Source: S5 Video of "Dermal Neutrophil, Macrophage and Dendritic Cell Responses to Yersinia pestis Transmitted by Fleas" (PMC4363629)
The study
The authors let fleas feed on the ears of anaesthetised mice, then image the living skin by confocal microscopy to see how immune cells behave at bites with or without the plague bacterium.

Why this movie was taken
It is the example of a bite with a "moderate" number of bacteria (roughly hundreds, judged by eye). Five blocked fleas, carrying a Y. pestis strain that lacks the type III secretion system, were given about 50 min on the ear of a LysM-eGFP mouse. Green is eGFP: bright cells are neutrophils, dim cells are macrophages. Red is mCherry in the bacteria, expected near the image centre; hairs and hair follicles also autofluoresce red. Blue is Sytox Blue, marking nuclei of damaged cells and so the bite site; it is shown only at the start. Single panel, 20x objective, Z stacks every 2 min, starting about 15 min after feeding. The caption says 4 h; the last printed clock reads 4 h 40 min. No scale bar is visible in the frames supplied.

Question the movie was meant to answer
How, if at all, do neutrophils, macrophages and bacteria change in number, position or movement around the bite over time?

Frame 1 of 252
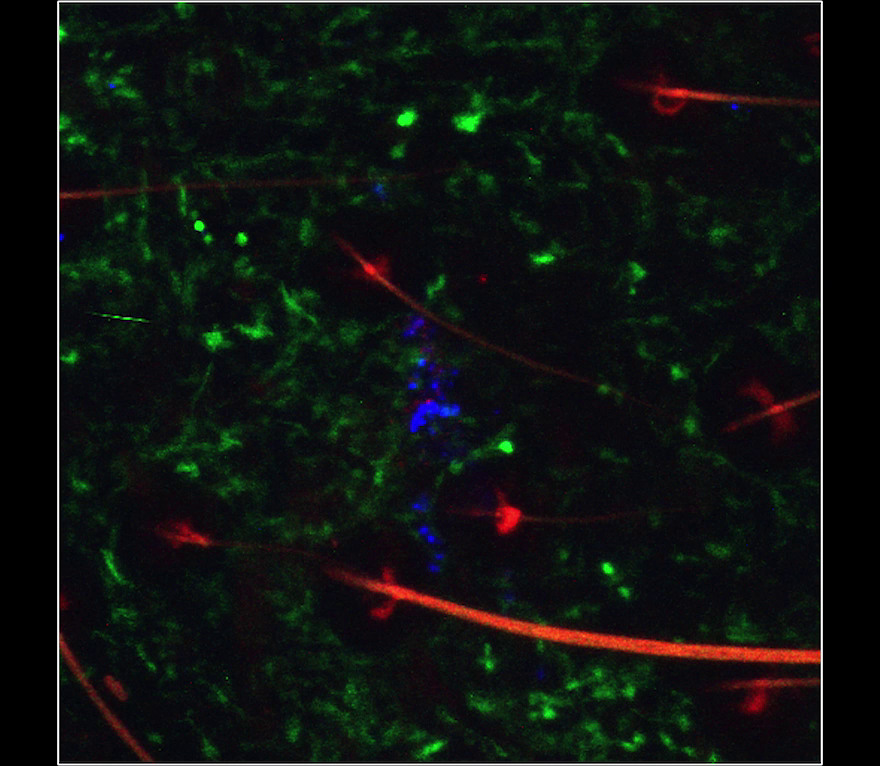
This is living mouse ear dermis just after blocked fleas fed, when a needle-like wound and a small dose of *Yersinia pestis* have arrived together. Resident macrophages normally survey this tissue, while most neutrophils circulate in blood. Products of damaged cells, bacterial molecules and resident-cell mediators can draw neutrophils out of vessels and toward a wound. These bacteria lack the type III secretion system, so they cannot inject the Yop effectors that normally disable phagocytes. The film therefore asks whether moderate numbers of bacteria in a bite recruit neutrophils, shift macrophages, or are themselves moved or lost.

Damage is confined to a narrow strip of Sytox-positive nuclei, consistent with mouthparts probing and tearing a small track through the skin. Faint mCherry specks lie among these nuclei and are probably deposited bacteria; the far brighter shafts and bulbs are autofluorescent hairs and follicles. Dim eGFP cells, many irregular or elongated, form a widespread network, as expected of resident macrophages. Only a dozen or so bright, compact neutrophils are present, scattered singly or in small groups, with one close to the damaged strip but no cluster on it. The wound exists, then, but mass recruitment has not begun; a single frame cannot show whether those neutrophils are already migrating.

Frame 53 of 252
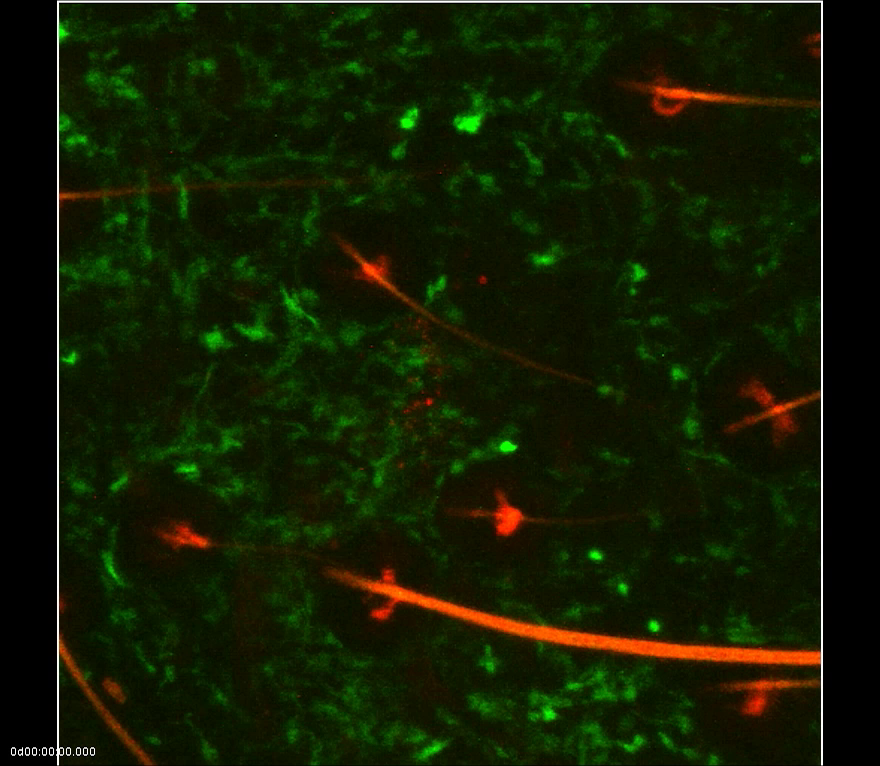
The bite is still in its pre-recruitment phase: bacteria lie along the wound, but neutrophils have not gathered on it. The opening view was a held still, and the clock now reads zero, so this interval shows only a short, unstated gap before the time-lapse. Dozens of mCherry specks trace the upper part of the strip where damaged nuclei lay, which strengthens the reading that the mouthparts deposited bacteria along their path. The brightest deposit, a short streak, sits on the densest patch of damaged nuclei, while the strip's lower end had damaged nuclei but shows no clear bacteria. The specks' greater clarity reflects the removed Sytox overlay and altered display, not growth, and the damaged nuclei have not been cleared.

A few neutrophils are already mobile. The small round cells far from the bite have left the imaged volume, a pair beyond the nearby follicle has shifted slightly, and another has appeared beside it; these may be patrolling or passing through vessels. The neutrophil nearest the wound has barely moved. Macrophages keep the same positions and shapes, as expected of resident cells, with no convergence on the bacteria.

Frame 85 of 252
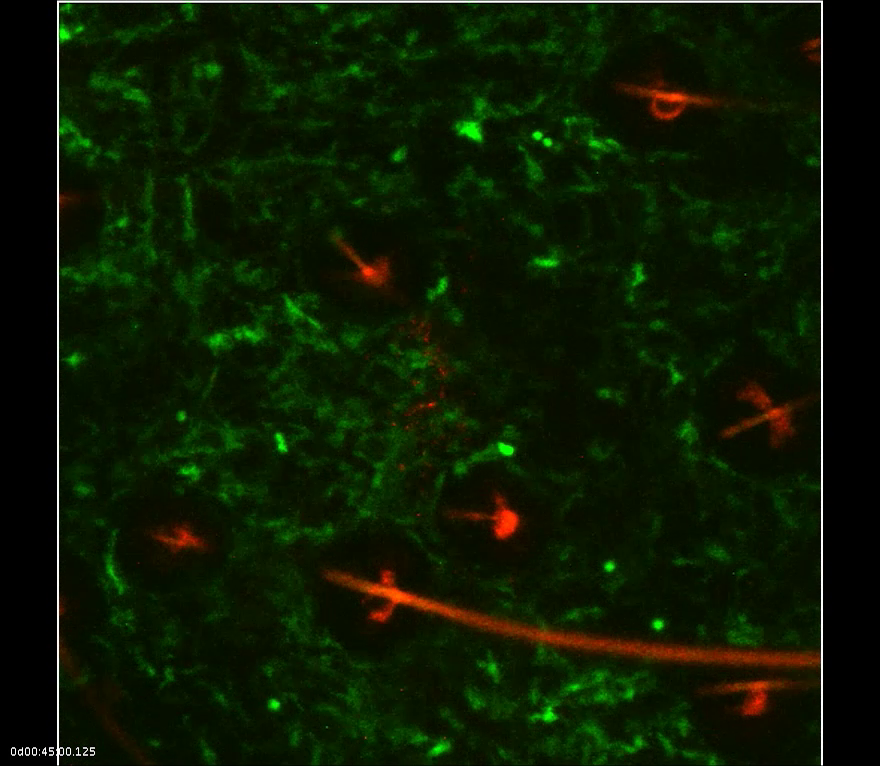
About an hour after feeding ended, this moderate dose still has not drawn neutrophils onto the bacteria, so any attracting signal is probably too weak or too recent to produce a swarm. Most neutrophils seem to be passing through. Single elongated ones appear beside the follicle beyond the bite and are soon gone. At 35 min about seven round cells appear together on one flank of the bite, between two follicles, and by the next time-point, 2.5 min later, the group has gone; such a fast, shared visit suggests cells inside a blood vessel, though none is labelled. One cell there at 37 min then crawls steadily past the bite's flank until 45 min, coming only a little closer to the bacteria.

Others settle. One reaches a larger bright cell far from the wound by about 22 min. Of three near the opposite follicle, one moves off within minutes and two stay round and almost fixed from about 17 min. The one nearest the wound also holds its place.

Macrophages keep their network without converging. The bacteria still trace the wound, now as finer, linked streaks. *Y. pestis* is non-motile, and hair shafts blur while follicle bulbs stay sharp, so the imaged depth has probably shifted and this need not mean spread or growth.

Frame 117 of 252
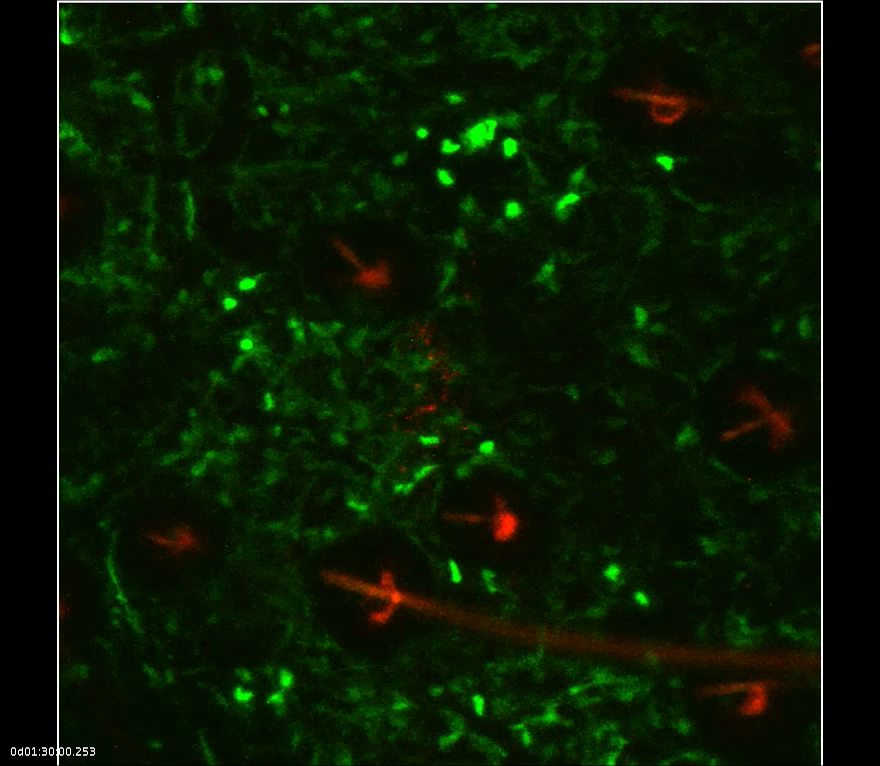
Recruitment has begun: neutrophils are now entering the skin from several places around the bite, which favours a delayed signal over one too weak to act. Few change until about 1 h. Then round cells collect against the large bright cell far from the wound, a tight group forms by 1 h 12 min, and by 1 h 30 min several have spread out from it, some on the side facing the bite. That pattern suggests a venule exit site rather than a swarm on bacteria, though no vessel is labelled. Smaller groups appear on other sides, and smooth rod-shaped cells near the lower follicles may be squeezed inside capillaries.

A few elongated bright cells now lie beside the lower end of the bacterial track, but most of it remains uncovered and in place, with no visible uptake. Beside the bite, the dim network looks more broken into compact cells; macrophages may be retracting, or the depth may have drifted.

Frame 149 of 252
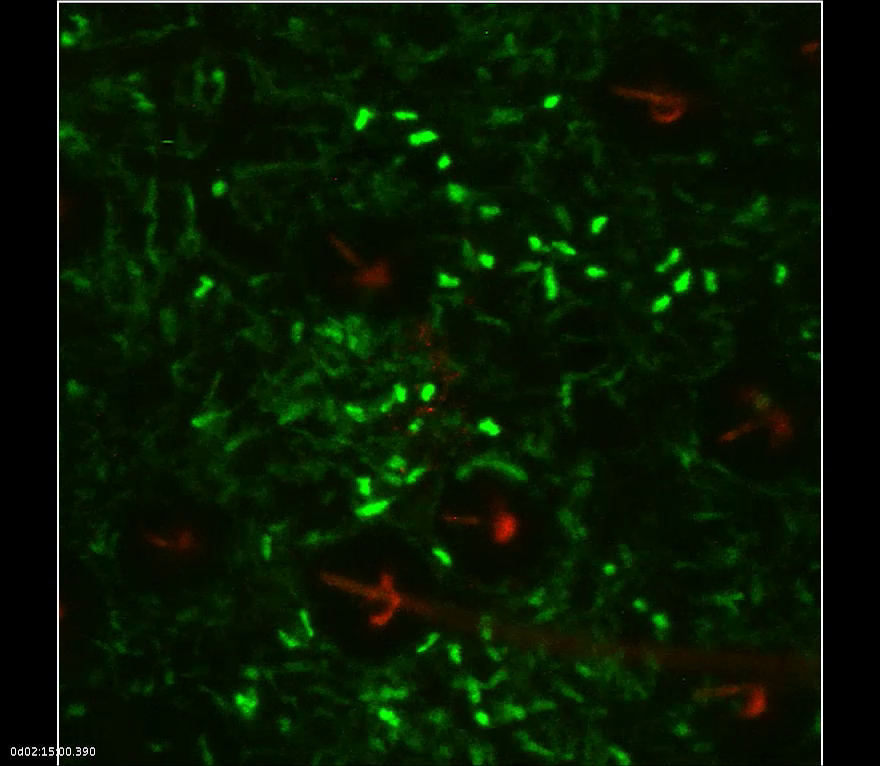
Recruitment is now delivering neutrophils to the bacteria, though as a trickle rather than a swarm. Near 1 h 45 min one or two lie at the lower track; by 2 h others touch its upper side, and at 2 h 15 min several sit on or beside the middle and lower parts. Some cells from the opposite follicle also seem to have moved toward the bite.

The distant cluster empties between about 1 h 52 min and 2 h 07 min, and its neutrophils string out in single file toward the bite's upper end. They may be crawling along a vessel or matrix fibres, or following signals from cells ahead (in other wounds, LTB4 relays such signals). Several instead scatter well to the side, so the attraction is incomplete. Because nothing large remains there, my earlier "large bright cell" was probably clumped neutrophils.

The bacterial track keeps its position, with no clear uptake or carriage. Dim eGFP over the bacteria thins only as much as it does across the rest of the field, so macrophages are not gathering there. On one flank of the bite, however, dim eGFP roughly doubles its cover between about 1 h 45 min and 2 h 05 min. Macrophages may be collecting there, but deeper neutrophils or a depth shift could look the same.

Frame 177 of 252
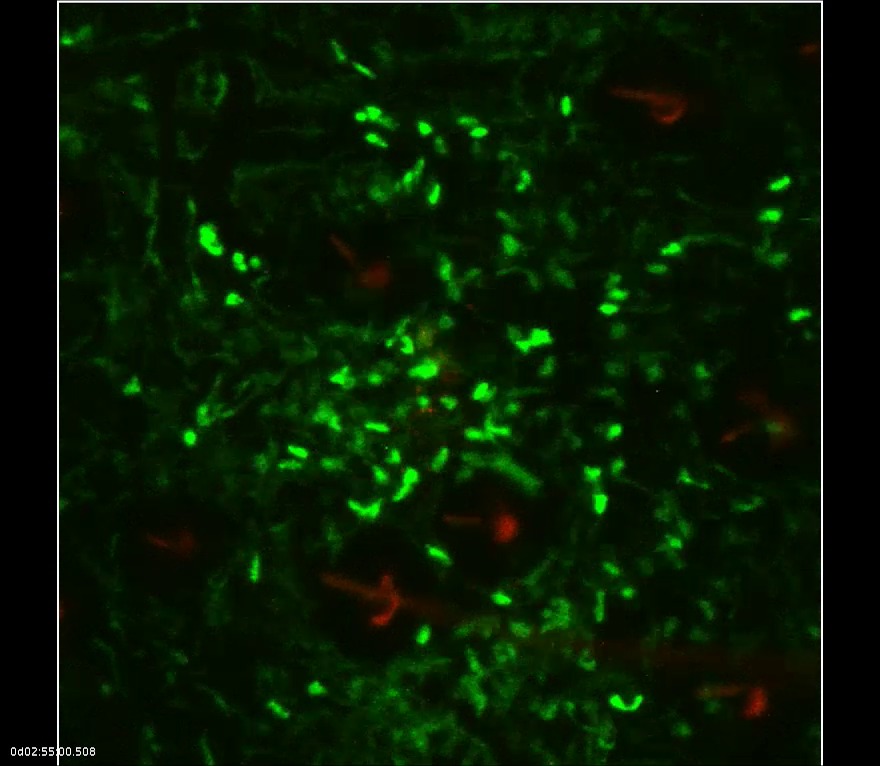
Neutrophils are now building up at the bite, so the trickle has become sustained recruitment, though still loose compared with a dense swarm. By about 2 h 27 min, several sit on the upper and middle bacterial track, where the single file had been leading. Small clumps form along the track and beside the adjacent follicle by 2 h 40 min, then change shape and partly loosen, so cells are pausing and interacting rather than locking into one mass. Supply continues: neutrophils gather again at the distant end of the file, and a new group appears beyond the upper follicle after about 2 h 47 min. Others still wander well outside the wound.

The bacteria remain in place, and by 2 h 55 min mCherry overlaps hazy eGFP at the track's upper end. Its signal is fainter than at the start, but follicle autofluorescence has faded at least as much, so bleaching or a depth change is enough to explain the loss. The overlap could mean uptake or only cells stacked above bacteria, and no bacteria are clearly carried away. Dim eGFP stays denser on one flank of the bite but does not close in on the bacteria.

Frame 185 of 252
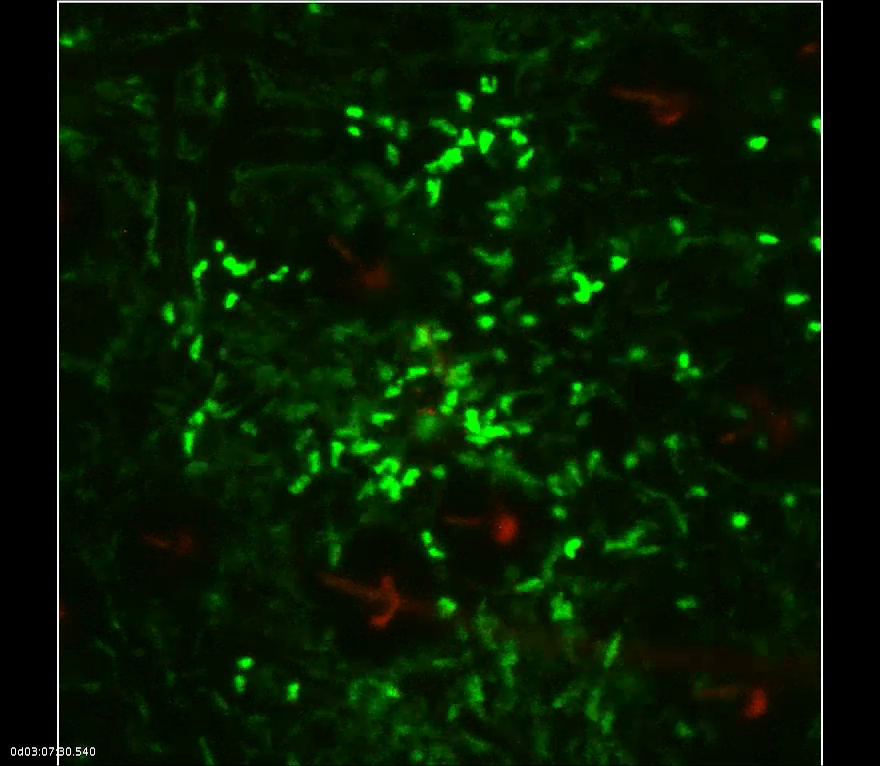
Neutrophil recruitment continues from several sides, and the cells stay motile and form short-lived contacts instead of locking into one swarm. Over this interval the bright cells in view rise from about 90 to about 120, with gains both near the bite and far from it. Beyond the upper follicle the change is mostly regrouping: scattered cells bunch by about 3 h, link into a branching chain by 3 h 05 min, and number about 20 by 3 h 07 min, only a few more than before. Their staying together away from the bacteria suggests a local exit site or staging point, probably a venule, though no vessel is labelled.

The clump beside the upper track breaks up within one time-point, and a different one forms farther out by 3 h 07 min. Tighter clumps also build on both sides of the lower track, so cells are concentrating around the bacteria.

The mCherry–eGFP overlap at the track's upper end stays in place while neighbours move past. Since the bacteria themselves do not move, this fits a stationary phagocyte holding them, but also a succession of cells lying above them. Other bacteria stay put, and macrophages do not gather on them.

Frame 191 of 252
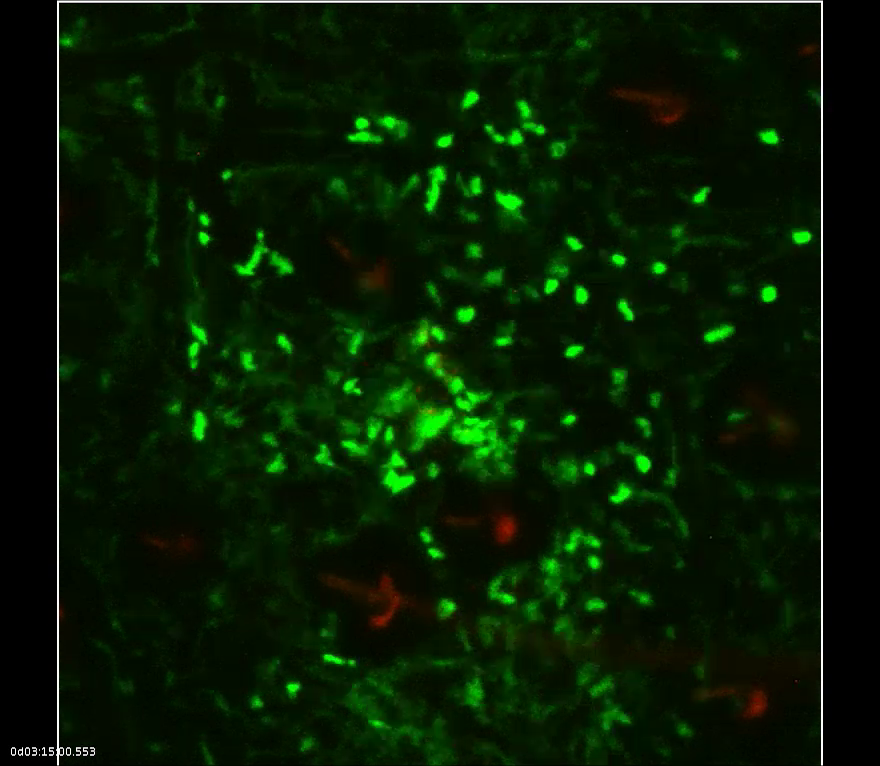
Neutrophils are now packing onto the lower bacterial track, so the bite is gaining cells faster than the tissue around it. At 3 h 07 min only hazy eGFP lay beside the lower mCherry specks. By 3 h 12 min bright cells had filled that spot, and by 3 h 15 min they nearly join the neighbouring clump. Bright eGFP close to the bite rises by about 40% over these minutes, against about 15% farther out, although most neutrophils still lie outside the wound. This looks like the start of a small, local swarm, forming beside the track's brightest bacterial deposit. Bacterial or damage signals probably hold it, perhaps with LTB4 from the neutrophils themselves, though no signal is labelled.

Clusters elsewhere remain temporary: the three-lobed clump outside the upper track separates into single cells by 3 h 10 min, and these then spread out without all heading inward. The branching chain beyond the upper follicle also breaks up, apart from a short linear file that may follow a vessel.

The mCherry–eGFP overlap at the track's upper end persists, still fitting a stationary phagocyte. Some bacteria below are now partly covered, and autofluorescence is fading across the field, so fainter mCherry there need not mean killing. Macrophages do not gather on the bacteria.

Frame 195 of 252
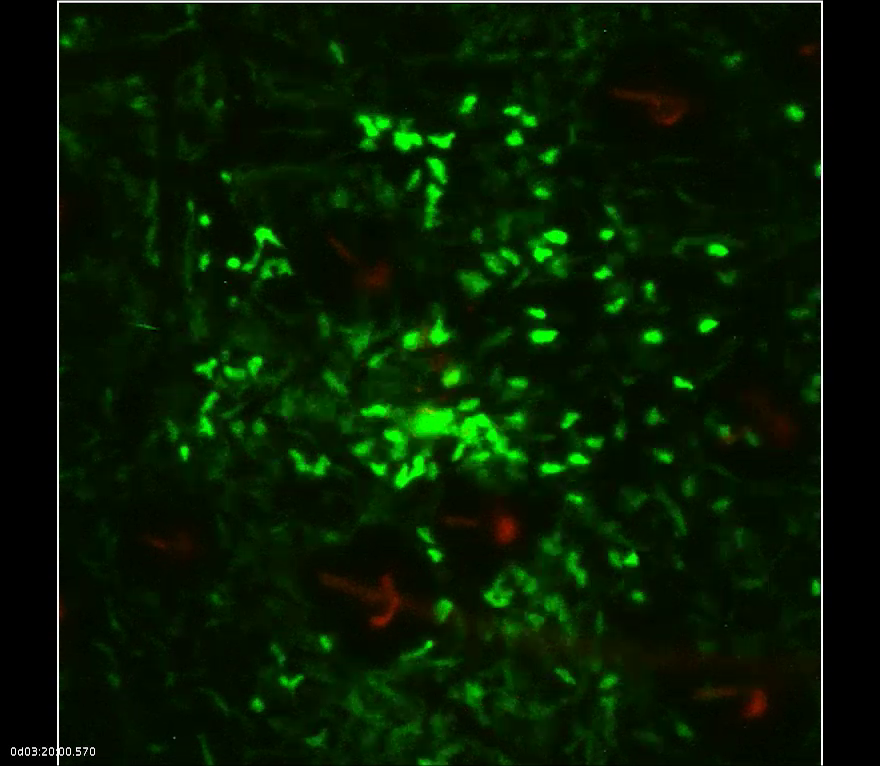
The neutrophils on the lower bacterial track are now holding together as a swarm core. Neighbouring clumps merge by 3 h 17 min, and the core is still in place and very bright at 3 h 20 min, while a clump just outside it breaks into single cells within one time-point. This lasting contact suggests that retention signals are strongest there, perhaps from bacteria, damaged cells and the neutrophils themselves.

The row of neutrophils along the upper and middle track thins, so cells there are moving on, possibly into the core. Faint mCherry remains between the few left, but the overlap at the upper end has separated into mCherry flanked by bright cells. That weakens my reading of a stationary phagocyte holding bacteria; stacked cells now explain it at least as well.

Supply continues: neutrophils bunch again beyond the upper follicle, above the persistent linear file, which still fits a vessel route. Others gather loosely between that file and the bite. Dim macrophages show no clear convergence.

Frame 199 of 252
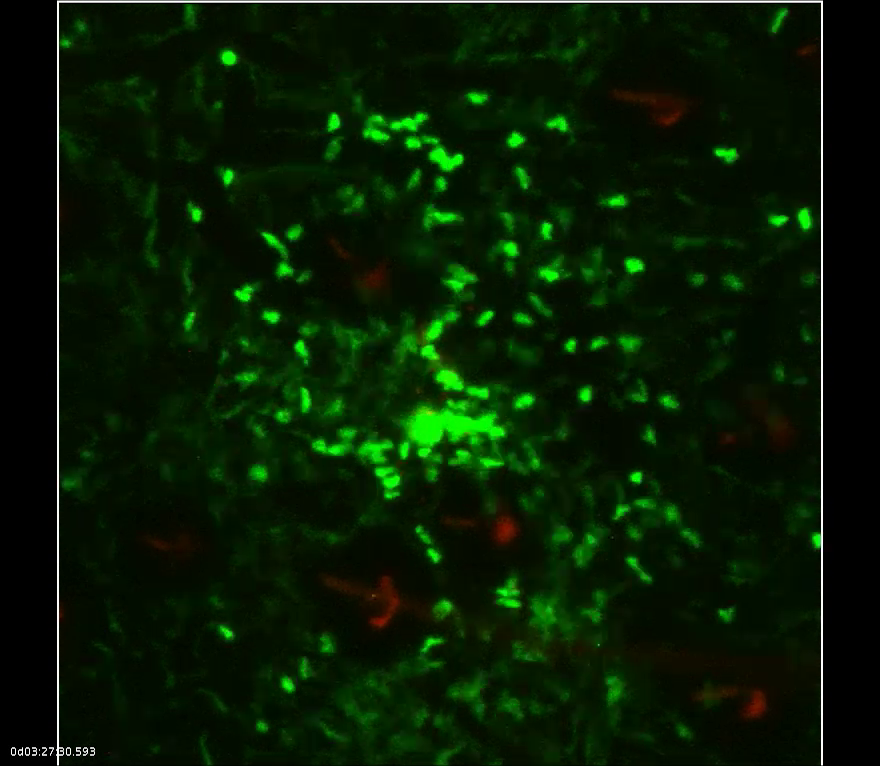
The swarm core is compacting, going from a loose gathering to a tight neutrophil aggregate. At 3 h 22 min it is still two lobes with cells trailing outward. By 3 h 27 min the lobes have fused into one dense mass in which single cells can no longer be told apart, though very bright eGFP also hides their borders. In zebrafish wounds, neutrophils touching necrotic tissue release LTB4 that drives such clustering (PMC7372224), and similar signals probably act here. The mCherry at the core's upper edge is the track's brightest deposit, a streak that has not moved since time zero. The swarm has therefore assembled on the main bacterial deposit, but whether those bacteria are inside cells is unresolved.

Neutrophils have also reoccupied the upper and middle track, lining up along the mCherry down to the core. The earlier thinning was therefore turnover, not loss of attraction. Around the upper follicle, clusters loosen into single cells, and the linear file has largely broken up; I called it persistent too soon, and it is weaker evidence for a vessel. The dim macrophage network stays beside the track without clear convergence.

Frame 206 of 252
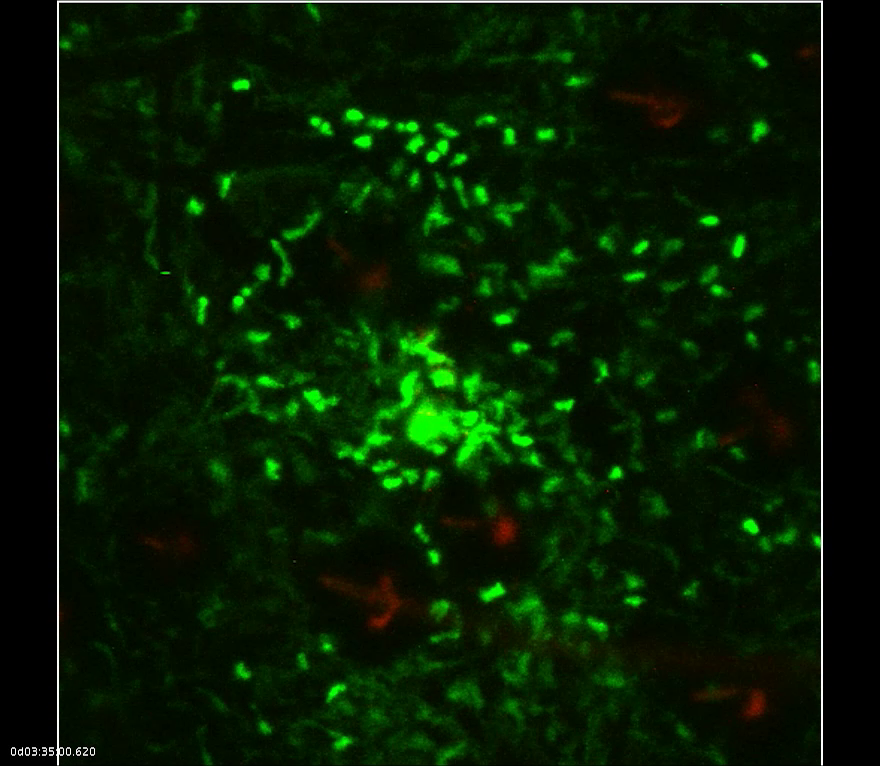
The swarm is widening from a single core into a neutrophil cluster that covers most of the bacterial track. The dense core holds its position throughout, but its side lobe opens into separate, elongated cells by 3 h 35 min, so its edge stays fluid while its centre retains cells. Neutrophils fill in around the upper and middle track by 3 h 32 min, nearly joining the core, and many around it now look stretched, several pointing toward it. That suggests crawling toward a shared source, perhaps LTB4 or bacterial and damage products, though shape alone does not give direction.

Beyond the upper follicle, the clumps open into a loose row of single cells, and another file curves along the follicle's side, so supply and temporary grouping continue there.

mCherry persists at the track's upper end and in flecks overlapping neutrophils near the core. Close contact is clear, but uptake or killing is not. Macrophages beside the track are now harder to tell from dim or deeper neutrophils, so their apparent loss there is not evidence of departure.

